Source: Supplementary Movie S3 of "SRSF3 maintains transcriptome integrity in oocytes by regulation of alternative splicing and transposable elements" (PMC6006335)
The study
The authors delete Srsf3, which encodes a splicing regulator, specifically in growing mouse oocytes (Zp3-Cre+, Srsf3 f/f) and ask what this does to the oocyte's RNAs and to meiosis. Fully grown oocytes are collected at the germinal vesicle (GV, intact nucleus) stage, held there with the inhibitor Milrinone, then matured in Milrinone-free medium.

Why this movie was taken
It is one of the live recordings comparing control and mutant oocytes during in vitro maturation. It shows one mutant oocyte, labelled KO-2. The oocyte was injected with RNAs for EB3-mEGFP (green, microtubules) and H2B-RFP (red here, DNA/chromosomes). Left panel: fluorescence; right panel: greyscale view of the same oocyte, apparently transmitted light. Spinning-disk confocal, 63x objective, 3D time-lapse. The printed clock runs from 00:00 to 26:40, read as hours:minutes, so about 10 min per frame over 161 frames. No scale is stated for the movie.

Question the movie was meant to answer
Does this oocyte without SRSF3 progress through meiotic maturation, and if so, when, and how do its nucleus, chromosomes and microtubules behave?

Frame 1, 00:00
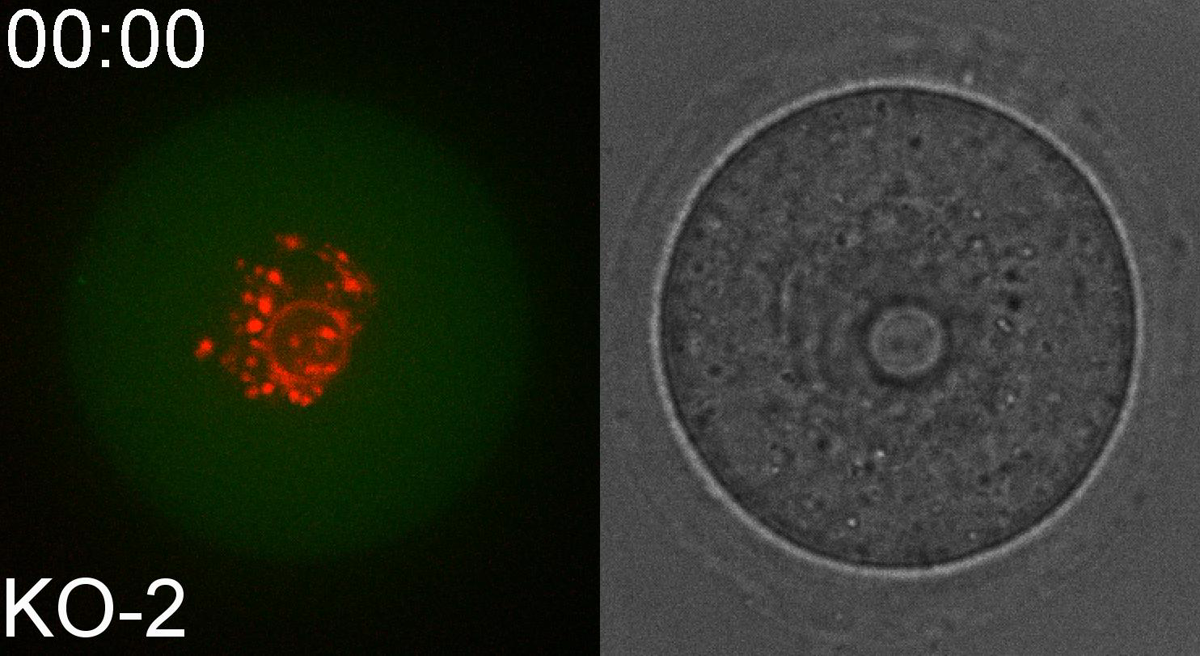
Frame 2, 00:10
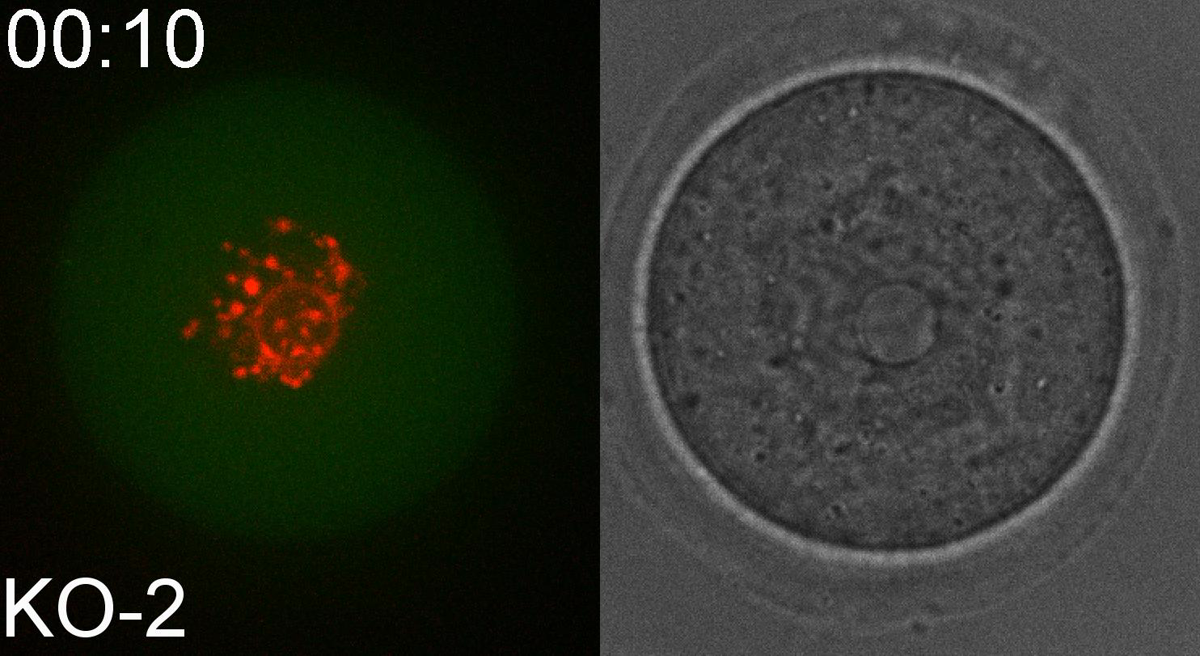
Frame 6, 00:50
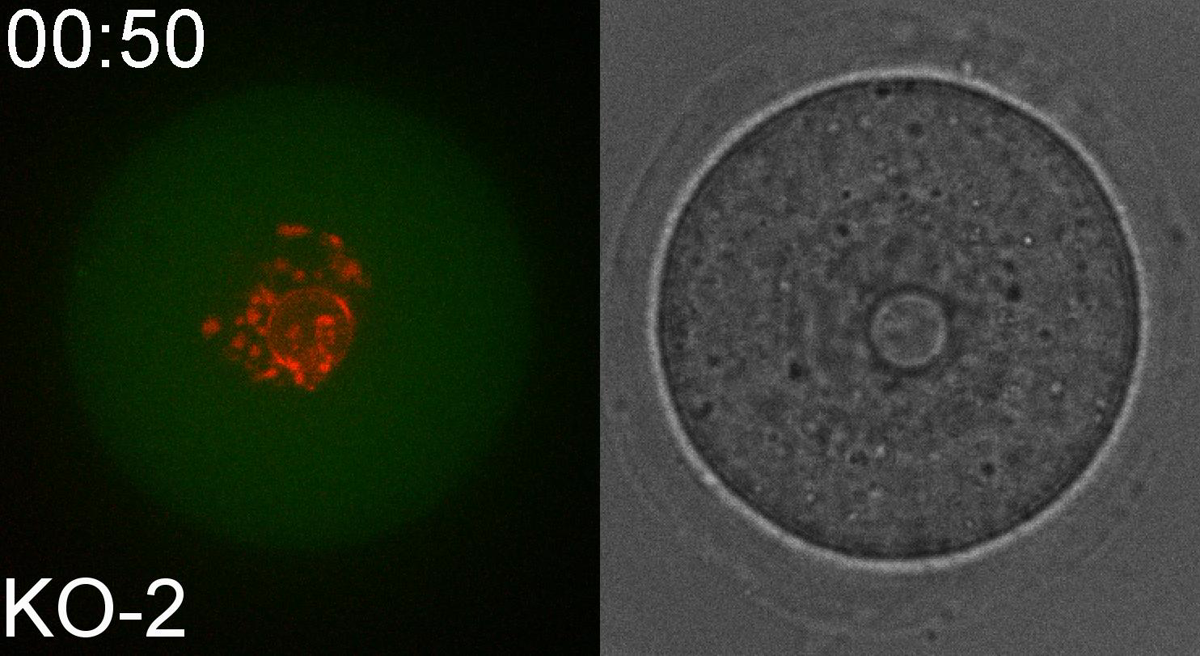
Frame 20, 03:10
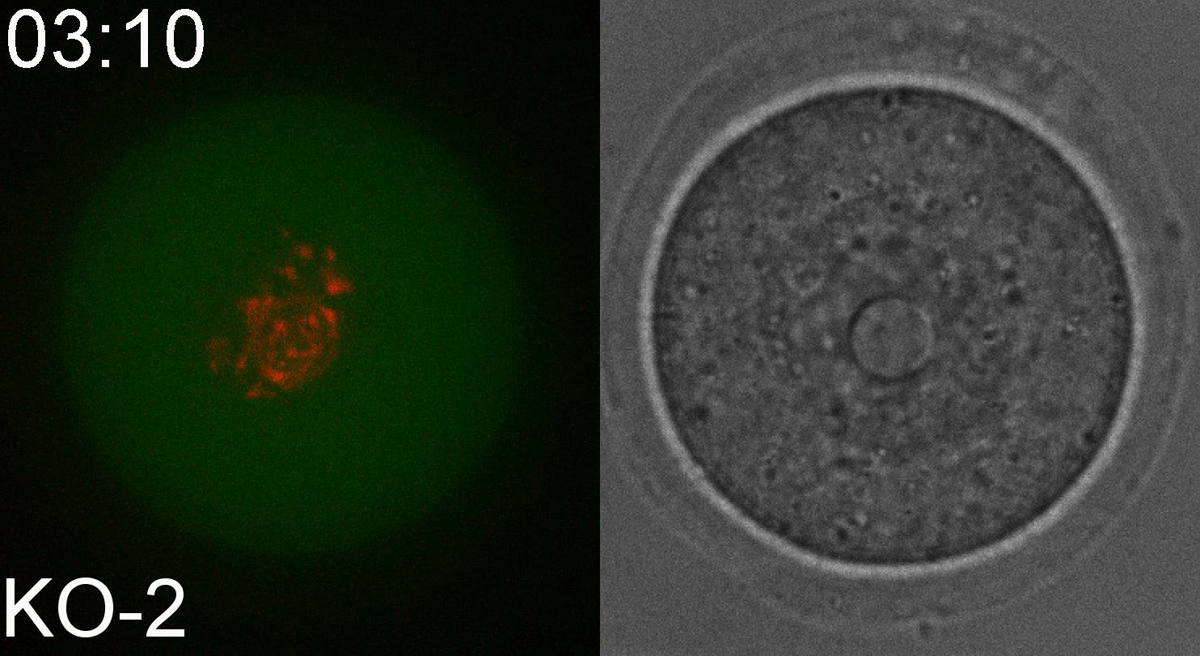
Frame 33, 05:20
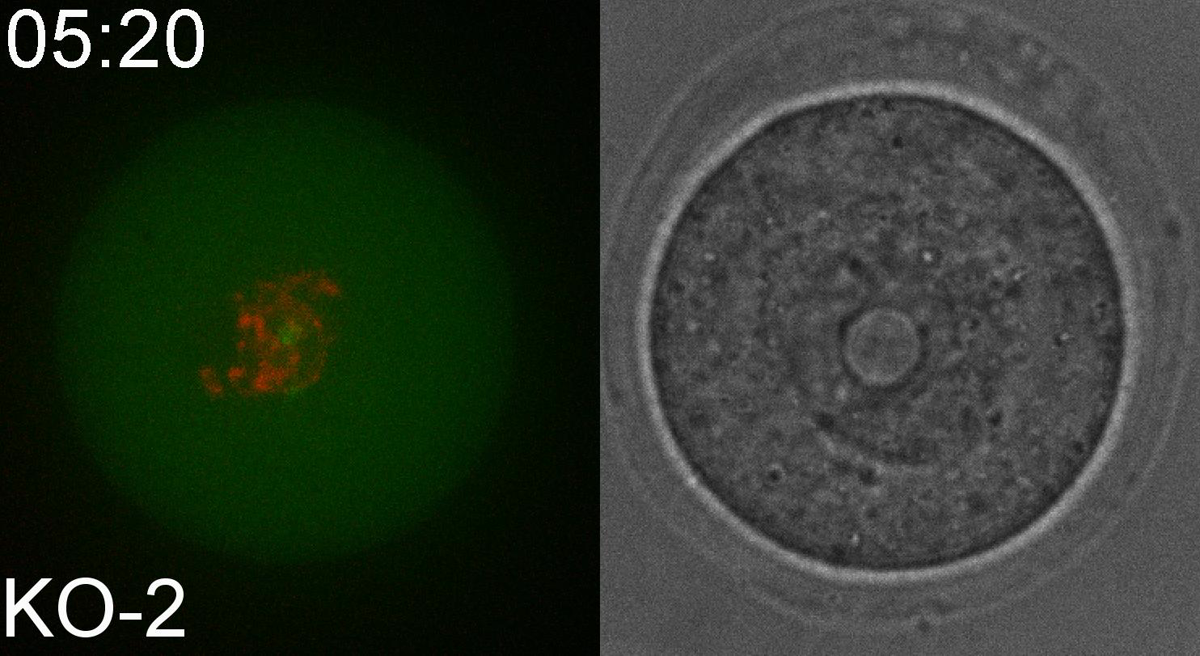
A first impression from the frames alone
Chromatin draws slowly inward for hours before nuclear breakdown. Seen: between 00:00 and 05:20 the outline enclosing all H2B-RFP clumps shrinks by roughly a fifth to a quarter in both directions. Outlying clumps end up nearer the nucleolus, while the nucleolar rim does not shrink and may be slightly wider. The notes treated this period as direction-less jostling, and over shorter windows it does look that way. Known: oocytes move from a non-surrounded to a surrounded-nucleolus chromatin state late in growth, and the surrounded state is linked to meiotic competence. Inference: this oocyte may have been finishing a delayed chromatin transition during the recording, which could be part of why it resumed late. Slow shrinkage of the nucleus, early condensation, or bleaching of the outermost clumps are alternatives.

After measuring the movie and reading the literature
Chromatin patch narrows one-sidedly before late nuclear breakdown
In the one filmed mouse egg cell lacking SRSF3 whose nucleus broke down late (1 of 1), the visible chromatin patch became about 17% smaller in the five hours before, mainly from one side and without a brightening ring around the nucleolus; whether it truly contracted or partly turned in depth could not be tested.

What could not be tested comes first: a flat display cannot separate contraction from turning in depth, and one late-breaking oocyte cannot link chromatin state to timing.

A mouse oocyte's nucleus holds one large nucleolus, and late in growth its chromatin gathers into a ring around it (NSN to SN). Oocytes without the ring resume meiosis less well and later. The first reader saw chromatin in a slow Srsf3 mutant drawing inward for five hours and proposed that the oocyte was completing this step.

The shrinkage is real in this oocyte (1 of 1). With thresholds rescaled to each frame's brightness, patch diameter falls about 17% between frames 1 and 33, well above scatter. H2B-RFP brightness halves, but artificially dimming frame 1 changes the rescaled diameter by under 1%; by a fixed threshold it gives 6-8% false shrinkage. The nucleolus keeps its size.

The shape of the change differs from the description. Length along the NE-SW line holds until frame 33; the loss is across it, where the upper-left edge retreats from 97 to 62 pixels. Signal moves over the nucleolus, from 35% to 51% of the total, but over its centre, while relative rim brightness falls. A forming ring should brighten the rim. Clumps sliding or rolling over the nucleolus would look like this. Turning alone fails for the last half hour, when the long axis shortens too, and the nucleolus vanishes between frames 36 and 37. EB3 foci appear at 03:40, but the inward trend was already running.

The sister mutant KO-1, which never breaks down, is mixed evidence. Its minor axis also narrows, yet it turned in-plane, its early frames are dim, and its overall spread is nearly flat after frame 20. This leaves a faster, KO-2-specific compaction possible. The control breaks down within 20-30 minutes and cannot test it.

The source paper does not report this: text and Fig. 1c,e give late breakdown and two stills. The nearest study filmed wild-type NSN oocytes with tagged H2B, found an 8.9 h mean maturation delay, and saw three of four break down late without passing to SN. Late breakdown therefore does not imply a completed transition. SRPK1 inhibition blocks the transition and lowers breakdown, so a link between SR proteins and chromatin configuration is plausible but not shown here.

Verdict: modest, one-sided narrowing in one oocyte, cause unresolved; delayed SN transition not supported (about 10%). Original z-stacks, an envelope marker and configuration scored before release would settle it.

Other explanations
1. NSN-to-SN transition completing before GVBD (first reader's view), about 10%. Needs a growing perinucleolar ring. For: outlying clumps end nearer the nucleolus and the share over its disc rises 35% to 51%; the NSN-to-SN change can occur in arrested culture and 23.8% begin before 5 h; KO-1 without GVBD is nearly flat after frame 20. Against: rim not brighter, clumps persist, a rim already visible at frame 1; 3 of 4 filmed wild-type NSN oocytes broke down late (>9 h) without transition.
2. Early condensation before GVBD as main cause, about 20%. For: EB3 foci from 03:40 and a slightly steeper last third. Against: the fall is near full rate from frame 1, and the last-third difference is about 1 SE; no CDK1 signal exists for this oocyte.
3. Shrinking nucleus as main cause, about 5% (12.4% GV area loss in wild-type SN oocytes). Against: preserved major axis. Not tested directly: the envelope could not be segmented.
4. Bleaching or threshold alone: rejected as sole cause.
5. Pure rigid turning: allowed for most minor-axis loss to frame 33, not for frames 34-37.

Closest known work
NEAREST, PMC9527251 (opened): wild-type NSN oocytes mature on average 8.9 h later than SN; H2B-YFP time-lapse before GVBD; NSN-to-SN occurs in arrested culture, yet 3 of 4 filmed NSN oocytes underwent late GVBD without transition. Same: late GVBD with loose perinucleolar chromatin filmed by tagged H2B. Left as new: a measured, one-sided fall in projected chromatin spread before late GVBD in one Srsf3-null oocyte.
PMC4016838 (opened at matched passages): Hoechst time-lapse; NSN GVBD about 17 min later than SN, almost static NSN chromatin before GVBD, 12.4% GV area loss in SN. Differs: minutes, wild type.
PMC11982682 (opened at matched passages; abstract): SRPK1 inhibition lowers GVBD, and NSN oocytes fail to reach SN. Differs: inhibitor, not Srsf3 loss.
PMC10380668, PMC6242890 (abstracts only): review; Rps26 loss arrests chromatin at the NSN-to-SN transition. One search for Srsf3 with chromatin configuration found no direct report.

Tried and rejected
Fixed-threshold hull (bleach-biased). Nuclear outline from EB3 exclusion and aligned transmitted-light averages: no dependable outline. Green-dip area: mostly zero pixels, uninformative rather than negative. Absolute H2B intensity as a condensation readout: confounded by bleaching and, in KO-1, by rising signal. Nucleolus fit fails in frame 3, which inflates its left extent; trends do not depend on it. Positive check: the same spread measures detect the known collapse around GVBD in KO-2 and in the control. Separating turning from collapse was not possible without the z-stack.

